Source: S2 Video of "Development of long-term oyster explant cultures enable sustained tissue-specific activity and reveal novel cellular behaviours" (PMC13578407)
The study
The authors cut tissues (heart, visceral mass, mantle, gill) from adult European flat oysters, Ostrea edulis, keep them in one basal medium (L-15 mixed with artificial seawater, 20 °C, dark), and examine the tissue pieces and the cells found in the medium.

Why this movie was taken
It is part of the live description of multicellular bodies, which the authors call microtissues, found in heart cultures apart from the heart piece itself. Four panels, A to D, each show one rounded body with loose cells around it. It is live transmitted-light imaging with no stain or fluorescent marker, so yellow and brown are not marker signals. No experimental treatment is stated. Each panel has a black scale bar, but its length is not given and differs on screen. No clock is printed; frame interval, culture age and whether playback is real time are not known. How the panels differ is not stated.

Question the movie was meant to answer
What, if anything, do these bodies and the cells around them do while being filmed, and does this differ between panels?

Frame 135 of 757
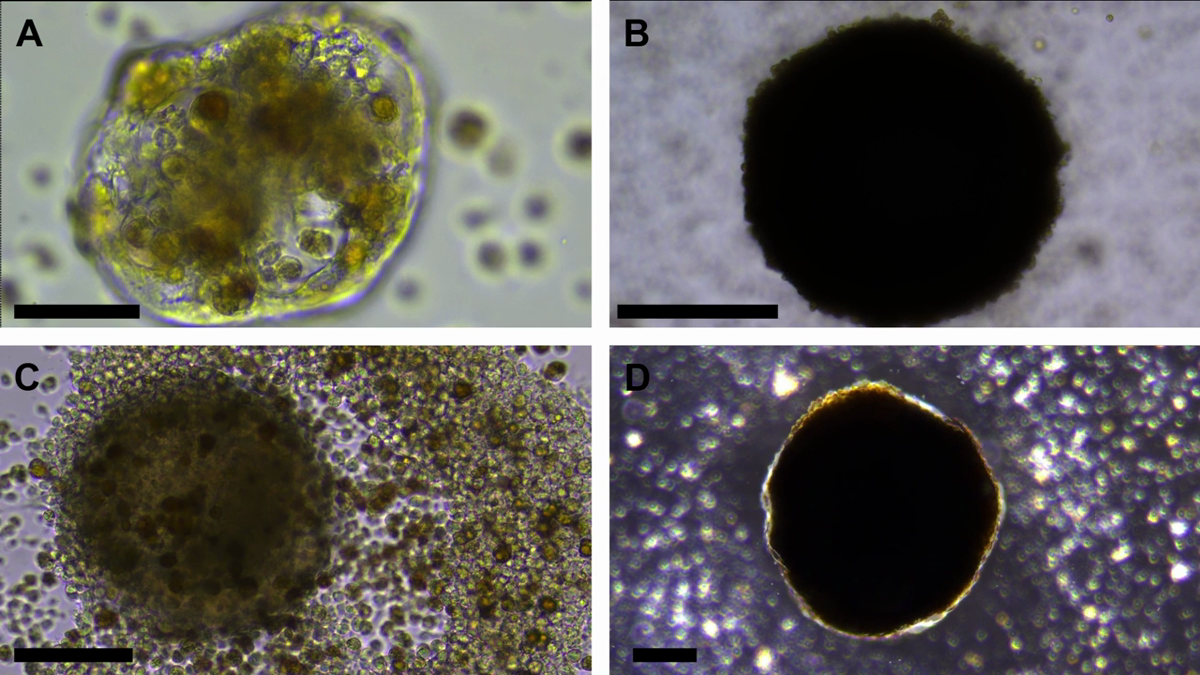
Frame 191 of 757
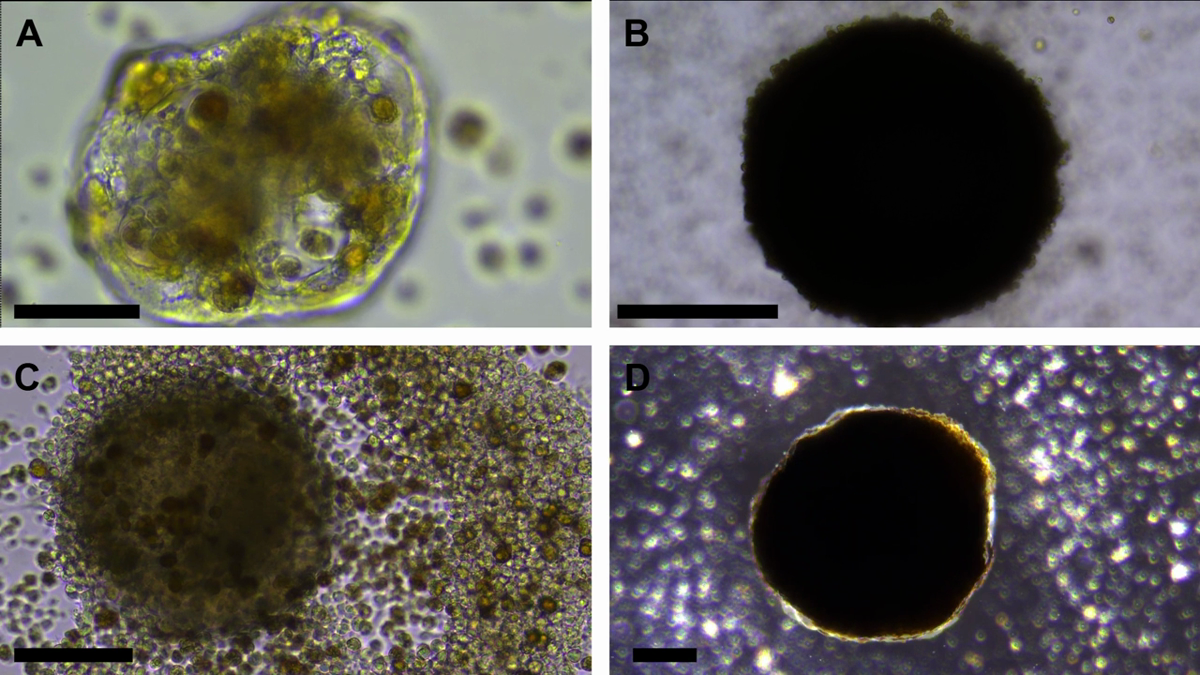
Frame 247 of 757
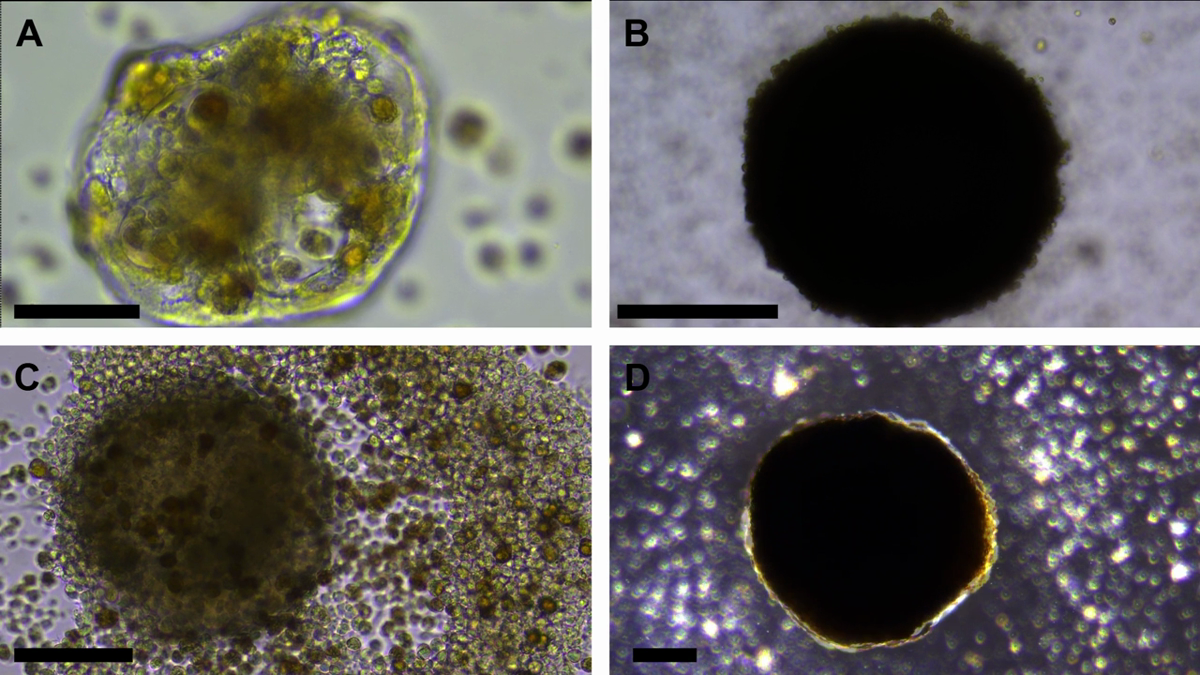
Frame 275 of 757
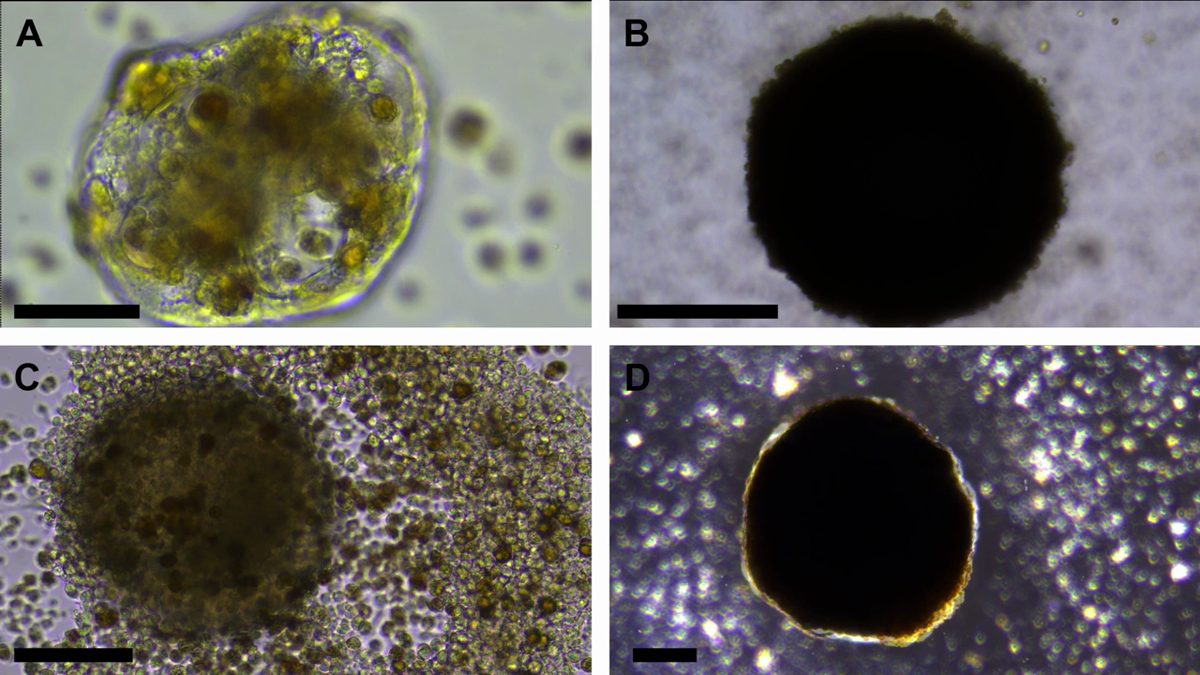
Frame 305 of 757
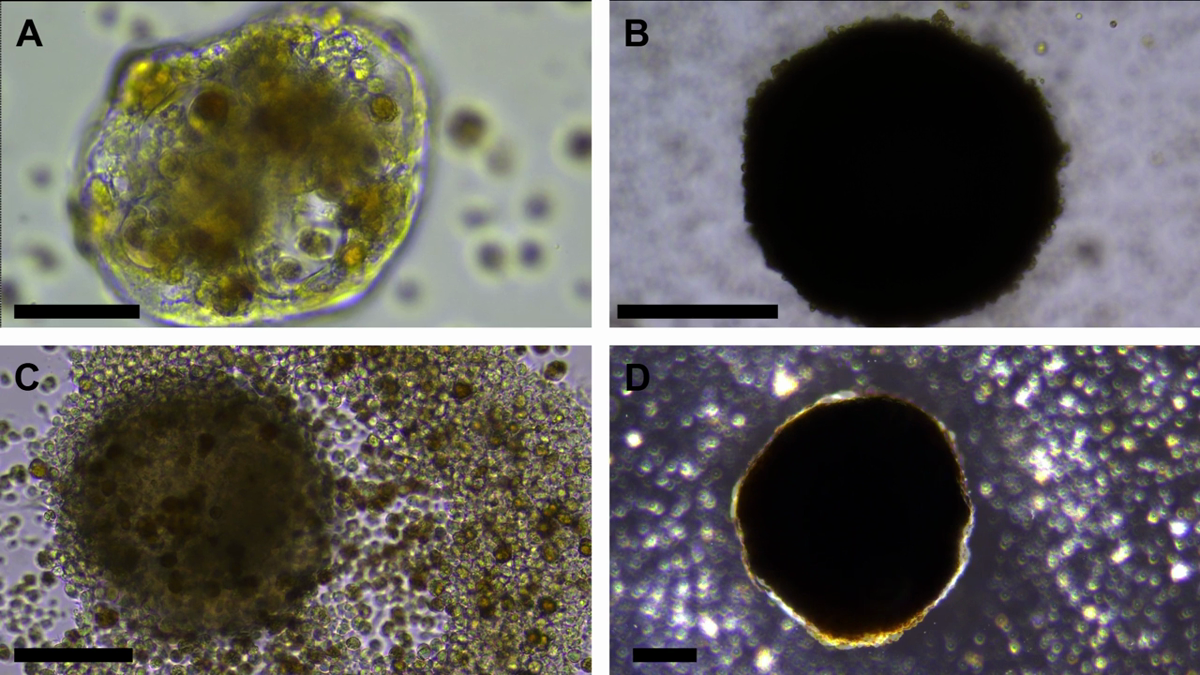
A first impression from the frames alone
Slow wall cycles of A and twitches of B share nearly the same period. B twitches near frames 109, 249, 405, 545 and 683. A's lower wall reaches its outermost positions near 135, 275-305, 417, 557 and 699. Both therefore cycle about every 140 to 155 movie frames, five times each, though A looks slow and smooth while B is a brief jerk. If the panels were filmed at the same rate, a shared intrinsic rhythm of surviving heart muscle would explain it and would favour contraction over rocking in A. It could equally be coincidence, a common disturbance, or aliasing of faster beats, because each image is held for about 14 frames. The notes dismissed one coincidence of timing but did not compare the periods.

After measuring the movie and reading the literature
Two of four oyster heart microtissues beat regularly
Two of four small bodies from oyster heart cultures (panels B and C) beat regularly about every 145–155 movie frames, while the slow body the first reader paired with B (panel A) sways at a similar average pace but too irregularly to show a shared rhythm.

Heart muscle in culture can keep beating. The question is whether two bodies, A and B, beat to one clock. What would settle it, time-stamped recordings, is not available, and the test that could be run went against A.

B moves regularly. In 5 of 5 events its dark body jumps about 3 pixels sideways in one or two image updates and slides back over the next two or three; the gaps average 143.5 frames with a spread of 8. Background moves 0.03-0.05 px meanwhile, by a method that recovered a planted 2 px shift, so the stage is not the cause. The outline does not shrink; contraction is inferred from the timing and shape of the jump.

A moves too, but loosely. Its lower wall comes out about five times, 174, 108, 158 and 110 frames apart, a spread four times B's. Its best fit is 146 frames, yet smooth noise does as well at some period 29% of the time, and its core, right wall and vacuole follow other, slower courses. The agreement in mean period is as the first reader said; it cannot decide between contraction and rocking.

C, left out of the finding, is the better partner for B. Parts of it shift about half a pixel in different directions while neighbouring cells hardly move. It strokes twice per cycle in 4 of 4 fully filmed cycles, and the cycle lasts 150-154 frames. Its period cannot be told apart from B's with four intervals each (p = 0.13 and 0.20), which is weak evidence of equality. D only turns, so the period is not made by the file.

So 2 of 4 bodies beat regularly at similar rates in movie frames. Panels refresh at different rates, and the link to real time is untested, as are muscle as the cause in each body and any common pacemaker. The ordinary explanation is separate bodies of like tissue beating within a limited range.

The authors already say that some microtissues contract, citing this video. I found no microtissue rate in the passages read; no figure or supplement could be opened. S1's tissue edge cycles near 250 frames, a different period. What is left as new is small: two periods in frames, C's paired stroke, and the finding that A does not securely share them.

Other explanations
1. Chance match in A, about 65%. For: p_any 0.19-0.65 in its two in-band regions and mode 2, irregular peaks. Against: best fits of lower wall and mode 2 do fall at 146-148.
2. Same intrinsic rhythm in A, B and C, about 10%. For: fits of 146, 146, 154. Against: A's irregularity, no clock, five cycles.
3. Common disturbance or stage motion, under 5%: panels differ in appearance, scale and update cadence, and the background in B and C stays still.
4. Encoding artefact, under 5%: updates come every 14-16 frames, steps near 251, 501, 751; D lacks the cycle. S1's 250-frame cycle equals that step spacing; it is a smooth movement of the edge, but I do not use it as proof of beating.
5. Aliasing of faster beats, about 5%: about ten images per cycle; in real time an alias would need a rate near the image rate, probably far above the 10-40 bpm the paper cites. Not excluded without a clock.
6. B rocked passively by contraction elsewhere, about 25%: its motion is nearly rigid. It would still be beating of attached tissue.

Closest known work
Nearest opened: PMC13578407 (source): same cultures, contraction of microtissues stated; periods not found. New here: periods in movie frames for 2 bodies, the paired stroke of C, and the failure of A's match. PMC7271890 (opened): Pacific oyster whole hearts beat up to eight weeks in culture; whole organ. PMC11832122 (opened): intact O. edulis, 14 ± 7 and 18 ± 4 beats per minute at 22 °C. PMC4916204 (not opened): oyster spat heart rate by video. Beating clusters from Magallana bilineata and rhythmic scallop heart cultures: known to me only through the source's discussion, not opened.

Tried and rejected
Phase correlation for body and background: missed B's visible jump, so the background values from checks are not used; replaced by template matching with planted shifts. Top-edge tracking in B hit the panel border. Outline tracing of A worked in some sectors only. Area in B does not show shortening. D outline in a check was noisy; redone with a strict threshold. One script returned nothing and was rerun.

